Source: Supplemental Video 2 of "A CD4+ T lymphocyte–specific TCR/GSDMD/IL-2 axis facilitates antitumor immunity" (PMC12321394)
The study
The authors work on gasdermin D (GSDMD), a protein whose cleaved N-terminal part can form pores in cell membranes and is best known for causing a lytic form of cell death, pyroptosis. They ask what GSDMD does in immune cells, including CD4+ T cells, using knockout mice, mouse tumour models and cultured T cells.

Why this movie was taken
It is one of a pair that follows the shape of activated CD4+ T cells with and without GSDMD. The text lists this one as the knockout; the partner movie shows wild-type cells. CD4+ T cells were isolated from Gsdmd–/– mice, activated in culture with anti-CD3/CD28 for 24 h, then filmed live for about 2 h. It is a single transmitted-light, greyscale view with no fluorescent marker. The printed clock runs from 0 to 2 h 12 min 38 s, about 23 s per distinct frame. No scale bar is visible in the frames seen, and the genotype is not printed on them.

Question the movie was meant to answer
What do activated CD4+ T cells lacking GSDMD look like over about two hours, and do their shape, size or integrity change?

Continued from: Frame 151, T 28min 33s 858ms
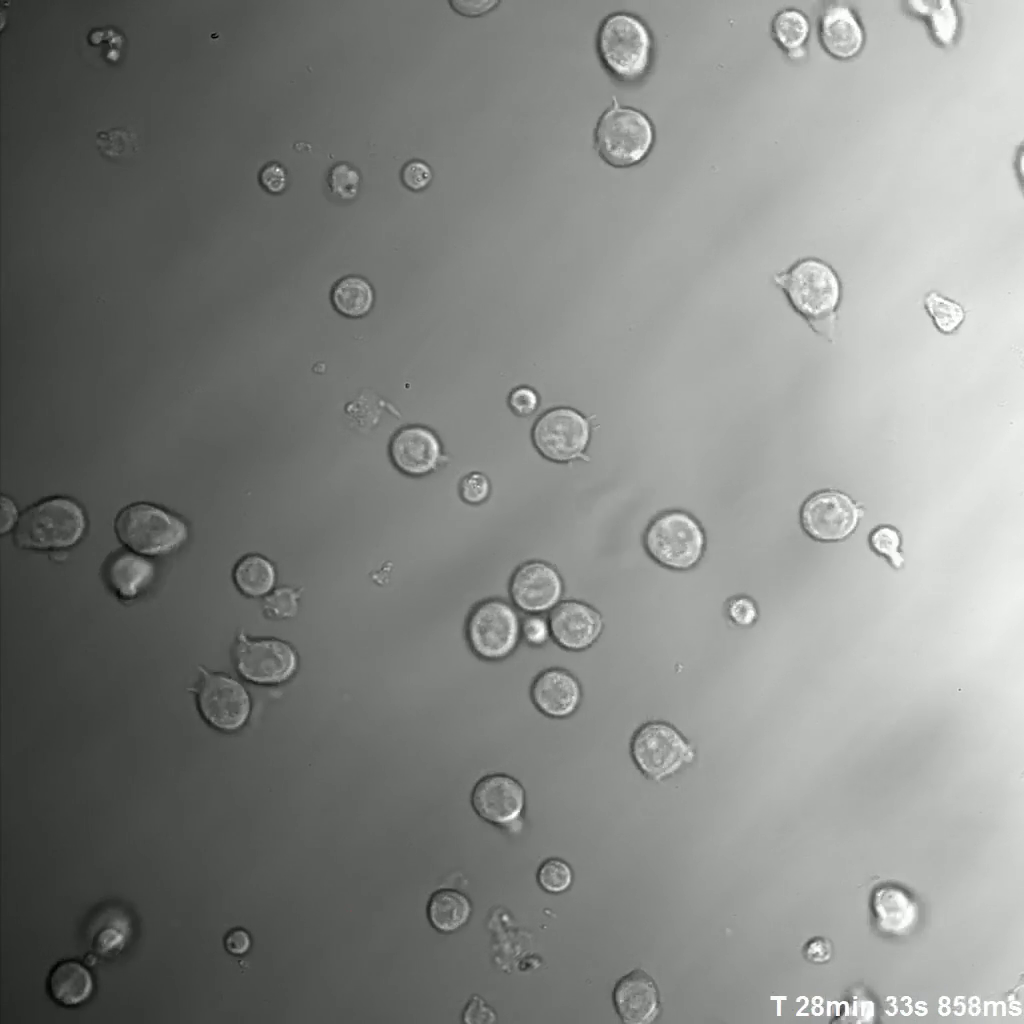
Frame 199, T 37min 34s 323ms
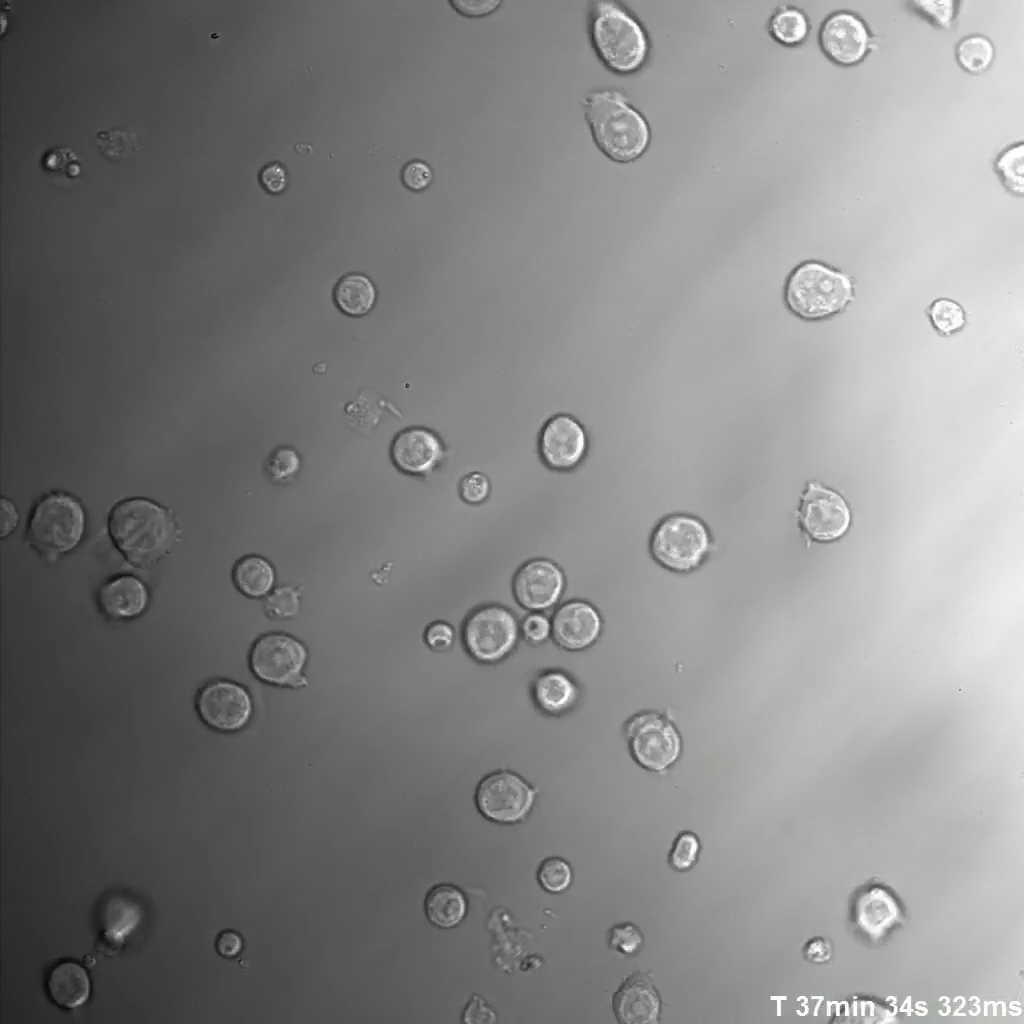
The GSDMD-lacking blasts still reshape without bursting, and their protrusions don't settle into a stable front. The blast below and right of the central cluster moves its active edge from right and below to the left side, then to the top. Actin activity is probably shifting around a cortex that isn't polarised by a persistent cue. The cluster's left member stretches into an oval, then rounds up in place.

Settling proves reversible for the lobed small cell that had stopped near the top: it stays put for about three and a half minutes, then takes up the common drift again just as a branched sheet of debris enters, without touching it. Renewed flow around it, or loss of a weak contact, could have freed it. A misshapen body that drifted in earlier comes to rest in the upper left. The debris reaches the left-hand blasts just before one looks wide and folded, so overlying material may contribute to that look.

A drifting cell turns round, spindle-shaped, tailed and then rod-like, probably through active contraction. The star-shaped drifter touches a blast and moves on, staying granular and knobbly, so protrusion and blebbing remain equally possible for it.

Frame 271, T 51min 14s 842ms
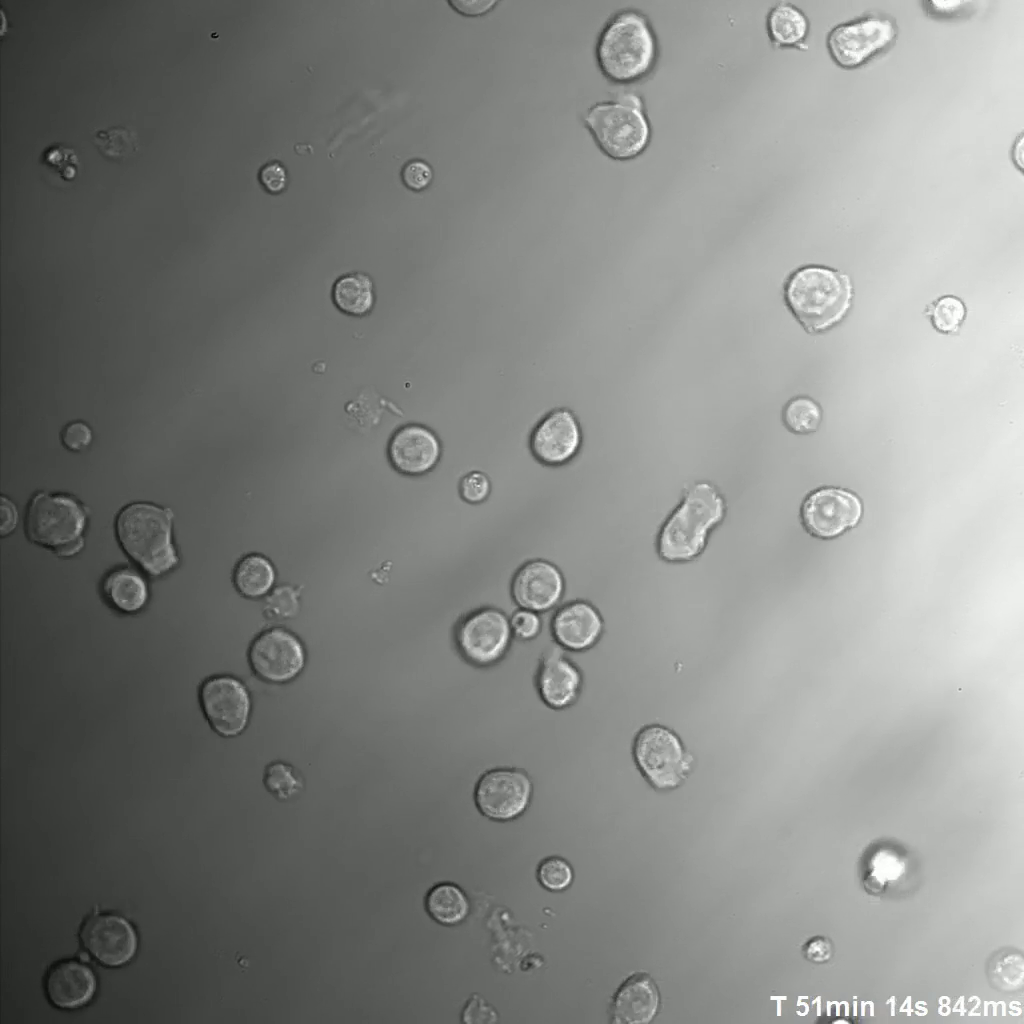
The GSDMD-lacking blasts continue remodelling, and none followed here visibly bursts. The blast right of centre alternates lobes and near-roundness before stretching into a waisted shape. Its neighbour below moves its protruding edge repeatedly around the cell, probably through shifting actin assembly and cortical contraction.

The lower-left cell of uncertain fate becomes a sharp, round, textured blast within about four minutes. While blurred it kept a small sharp foot in place as its body swung above, so it was standing off the surface on a narrow contact. Its recovery argues against death, and the absence of visible daughters against division. The left-hand blasts remain folded or angular after the debris sheet leaves, so I now attribute those shapes mainly to the cells themselves.

One drifting small cell nearly stops beside the upper-right blast for about two minutes, then continues; weak adhesion or physical obstruction could explain this. Another skirts the left-hand cells and later becomes star-shaped. A small cell at lower left that had stayed in place lets go at about 45 minutes and drifts out of view with its outline intact, so it detached rather than broke up; the particle left there was already present.

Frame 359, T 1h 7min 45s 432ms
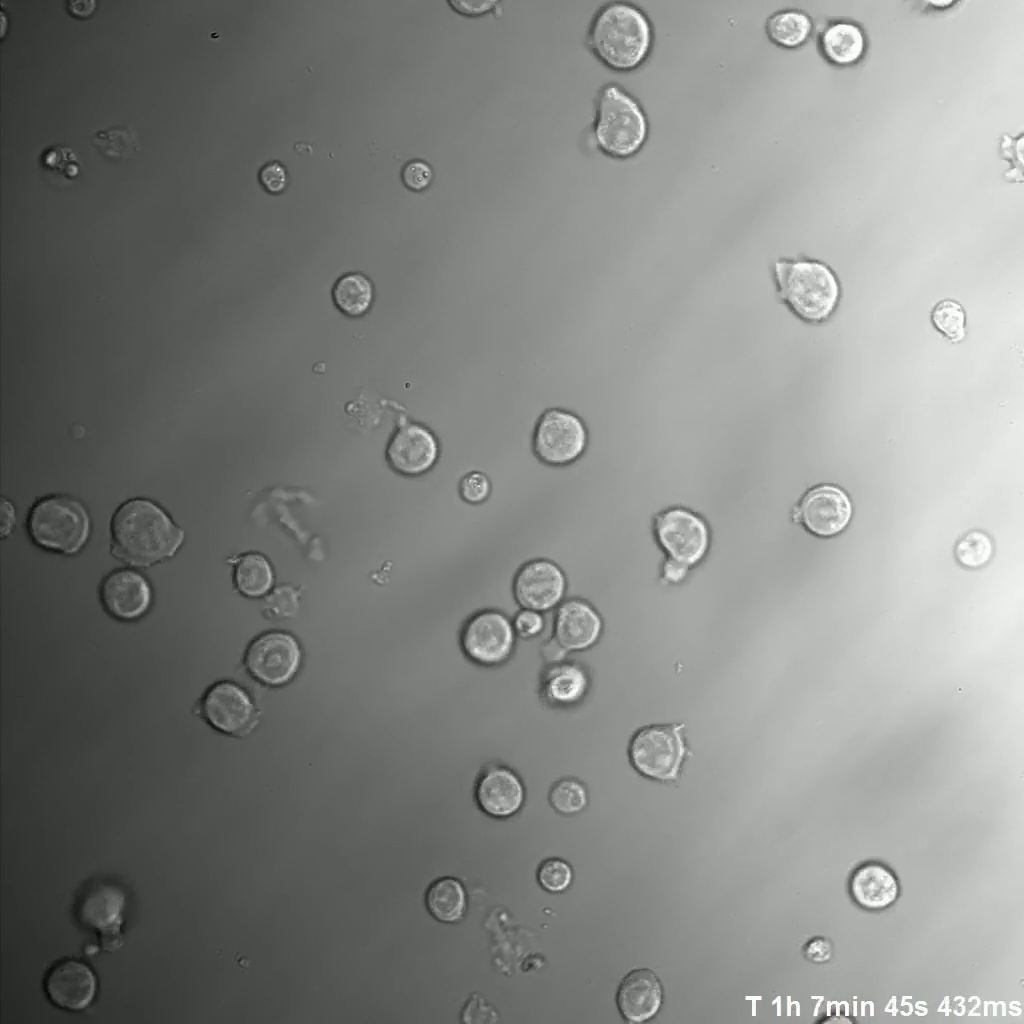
The brightest, long-blurred cell at lower right now gives the clearest evidence that GSDMD-lacking cells keep their integrity. Its blurred body leans now one way, now another, from a small sharp foot; it is still irregular at about 67 minutes, yet within half a minute it is a sharp, round, textured blast. It was therefore probably standing off the surface on a narrow contact all along, rather than dying.

The upper blast of the lower-left pair shows how this happens: most of its body leaves focus while a smooth, textured patch stays in focus and shrinks to a ragged base. That is what lifting would produce, and early damage is less likely.

The blast right of centre loses its waist without dividing, smooths into an oval, then squeezes out a necked lobe. Its lower neighbour shifts its ruffle around the cell before fanning out to the right, as expected when actin assembly and cortical tension lack a lasting polarity cue.

The cluster's top blast stays round with a band-like texture across its middle. Similar bands have shown since about 14 minutes, far longer than metaphase usually lasts, so a folded nucleus is likelier than a metaphase plate. A pale small cell drifts past anchored blasts with its outline intact.

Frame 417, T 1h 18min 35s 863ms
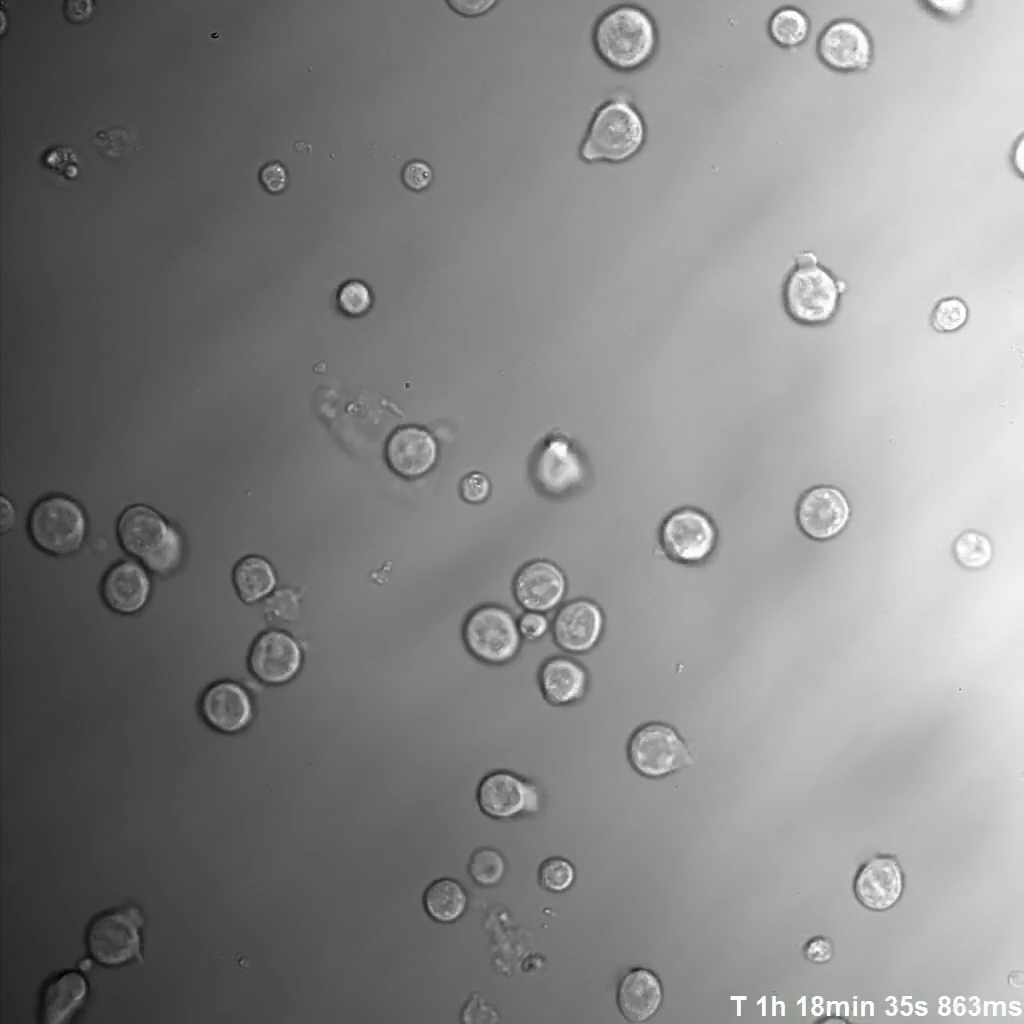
The GSDMD-lacking blasts pass through another round of spreading, contraction and recovery, and none visibly bursts. The upper blast of the lower-left pair spreads back from its narrow base, becomes sharp and round within about five minutes and then pushes out a small ruffle, which confirms that it had lifted rather than been damaged. The blurred cell below the central cluster likewise resolves into a textured, nearly round blast.

The blast above the cluster now goes the other way: round for several minutes, it stretches out a lobe, then turns bright and blurred within about two minutes and stays so. A small spot at its edge stays sharp while the blurred body turns about it, so it has probably lifted onto a narrow foot, though its fate is open.

Right of centre, the blast absorbs its necked lobe without shedding it, probably through cortical retraction. The cluster's top blast has not divided, which further weakens a metaphase reading. The pale small cell that had been drifting past the blasts slows from almost half a blast width per minute to less than a tenth as it rounds a stationary small cell and settles beside it, with its outline intact; contact or weak adhesion probably arrests it.

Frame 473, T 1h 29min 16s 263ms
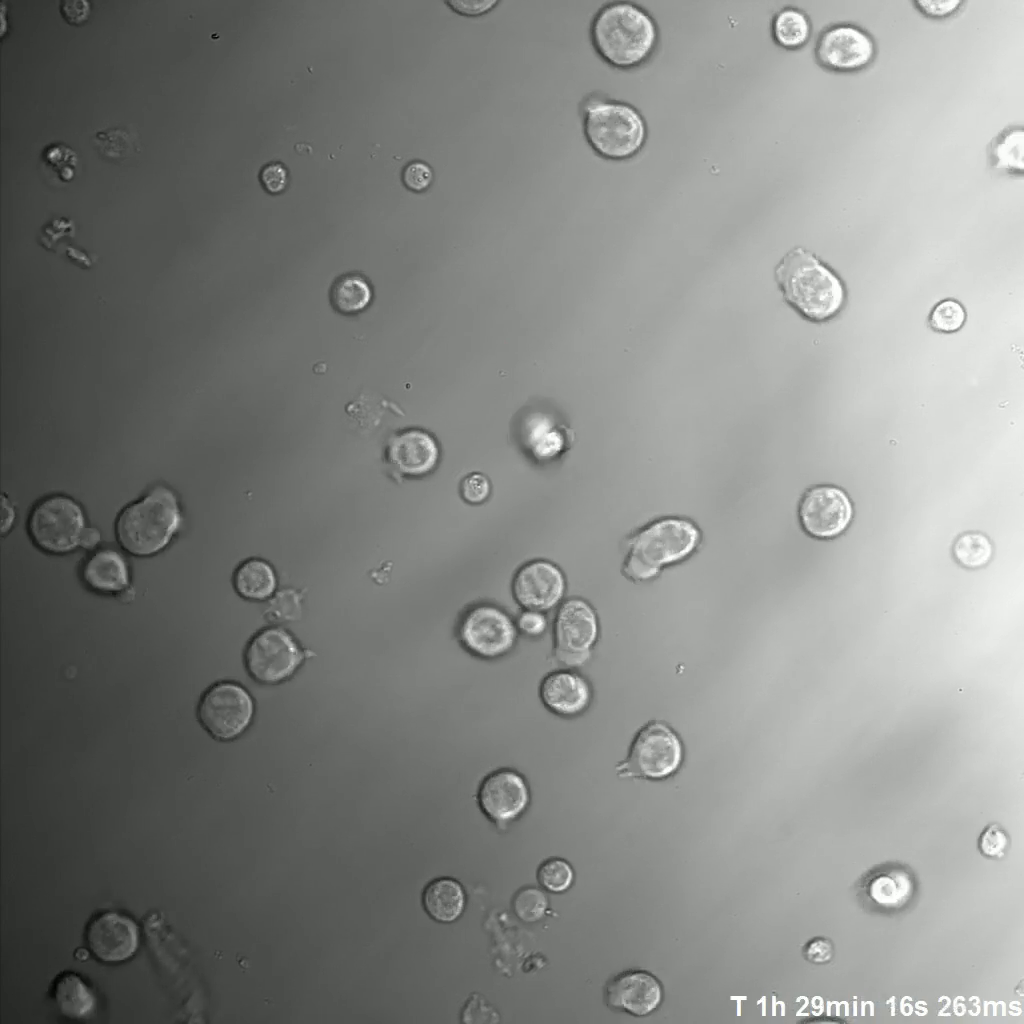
The GSDMD-lacking blasts are still remodelling vigorously, and none of those followed visibly bursts. The blast right of centre sprouts lobes from two sides, absorbs the smaller one and keeps a broad lobe at its lower end. Its outer neighbour stretches into a waisted form, then rounds within about two minutes. Such recovery fits actomyosin contraction against an intact membrane.

The blast above the cluster stays blurred but alternates between elongated and compact forms while its small sharp foot stays almost in place. It is therefore probably alive, lifted and tethered at one spot. At lower right, a sharp blast turns bright and blurred within about two minutes and stays so; lifting off the focal plane is likely, but early damage remains possible.

The cluster's top blast has formed no daughters, further weakening the metaphase reading, while its right-hand partner starts a lobe. A debris sheet that was already present drifts across and stops beside the lower-left blast. That blast extends a point toward it, then rounds up; brief contact or snagging could explain this.

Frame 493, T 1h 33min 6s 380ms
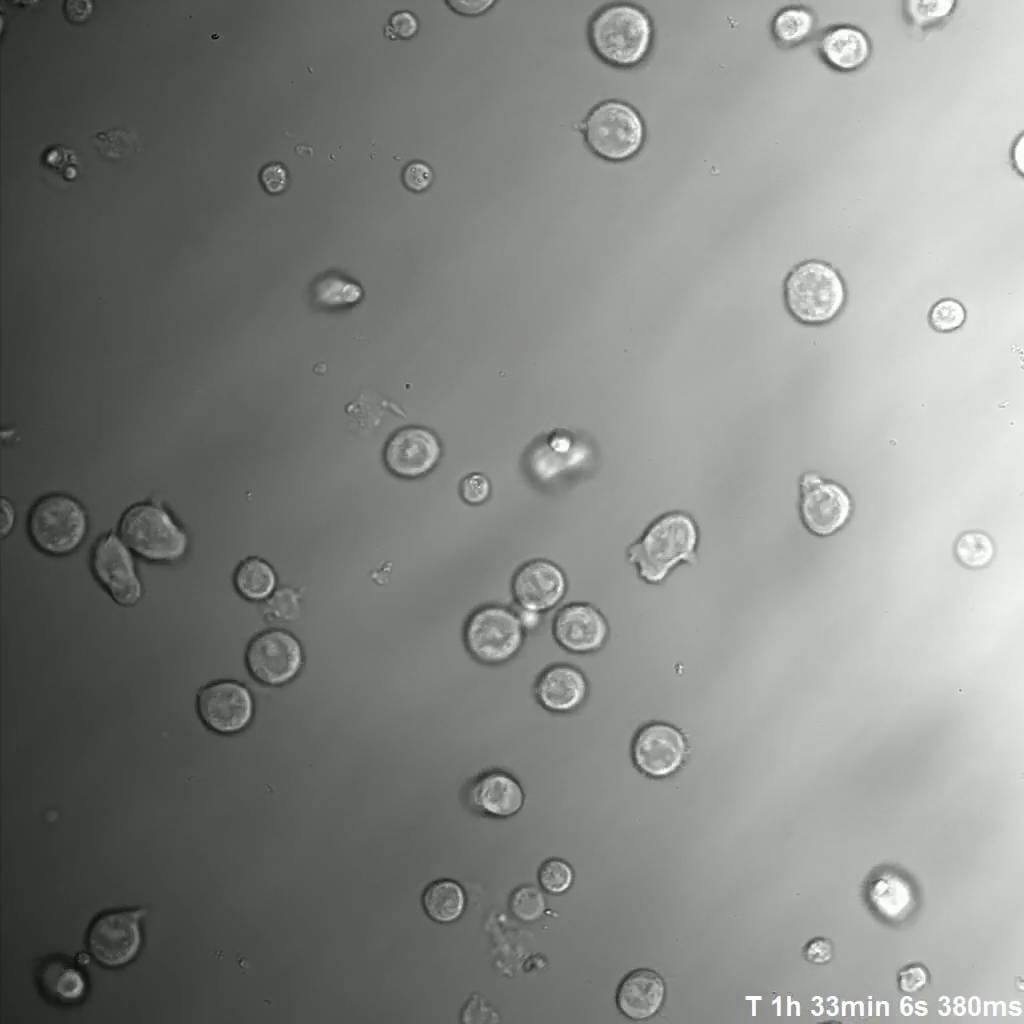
The GSDMD-lacking blasts complete whole protrusion-retraction cycles within minutes, and none followed visibly bursts. The cluster's right-hand blast draws in its basal lobe, extends and withdraws a point, turns angular, then rounds. Its neighbour below and to the right has ruffles on opposite sides before fanning to one side, then becomes nearly round within 50 seconds. That probably means competing actin-rich sites that cortical contraction can clear quickly. The upper-right blast absorbs its ruffle and stays round for two minutes, a quiet phase without obvious swelling.

The debris sheet leaves the lower-left blast, which later extends a new point; the sheet was only passing, and snagging isn't needed to explain such points.

The bright lower-right blast keeps changing outline but hasn't recovered its sharp texture, so activity is likely and early damage remains open. A small cell in the upper left turns elongated, bright and blurred within the last 50 seconds; contraction with tilting or lifting fits, but its fate is unproven.

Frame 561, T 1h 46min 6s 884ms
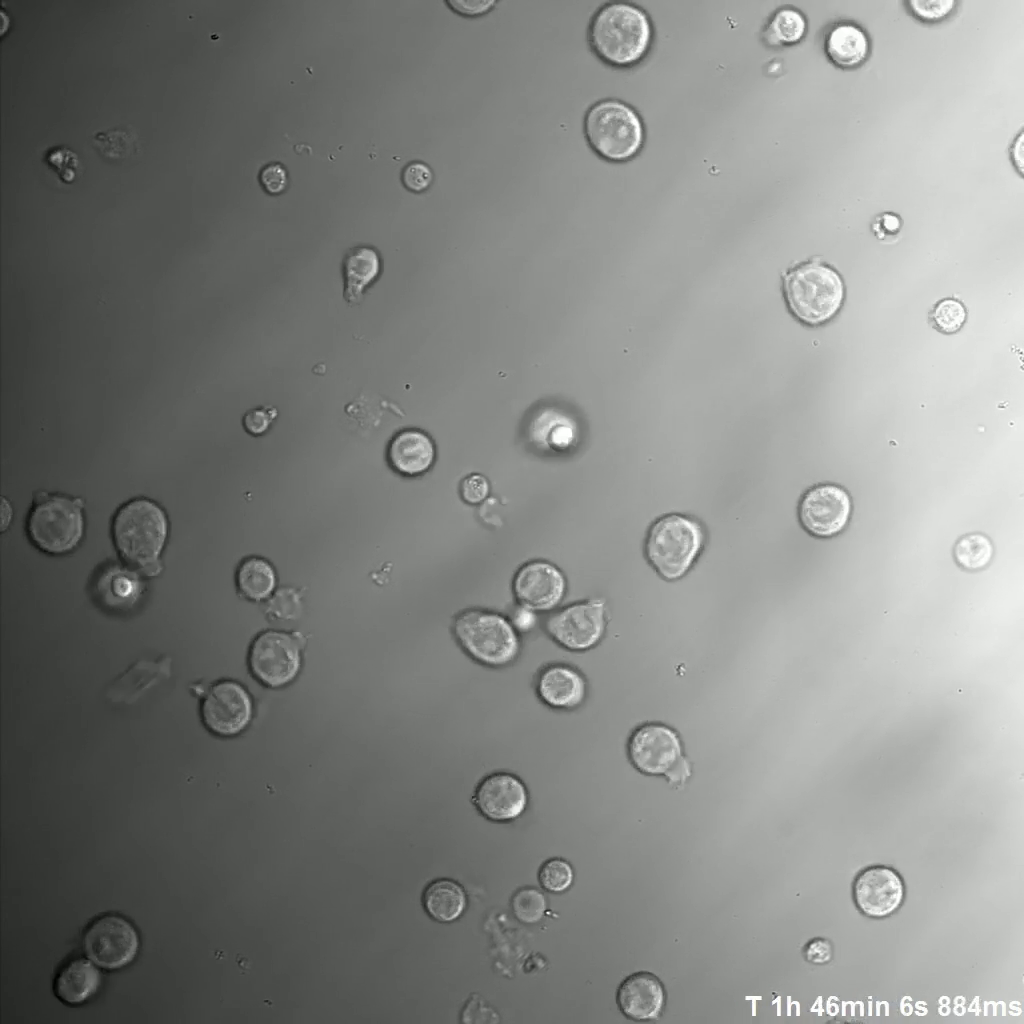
The GSDMD-lacking cells resolve two open fates in favour of survival. The bright lower-right blast becomes sharp, round and textured within about six minutes and stays so, making contraction with lifting a better reading than early damage. The elongated, blurred upper-left small cell rounds with visible texture, then repeatedly narrows onto a thin, sharp base while its body leans out of focus, so it too is probably alive, contractile and attached at one spot.

The lower member of the left-hand pair instead goes from elongated to round, then compact, bright and blurred. Earlier recoveries favour lifting, but its fate is unproven. The blast above the cluster compacts, then blurs again.

Right of centre, the blast shifts its lobe from one side to the other before nearly rounding, as expected if cortical contraction keeps overriding transient actin-rich sites. The cluster's outer members taper toward their small central cell late on; adhesion might anchor them there, or this may be coincident protrusion. No followed blast visibly bursts. The lobed small bodies and debris drift in already misshapen, so they do not show local death.

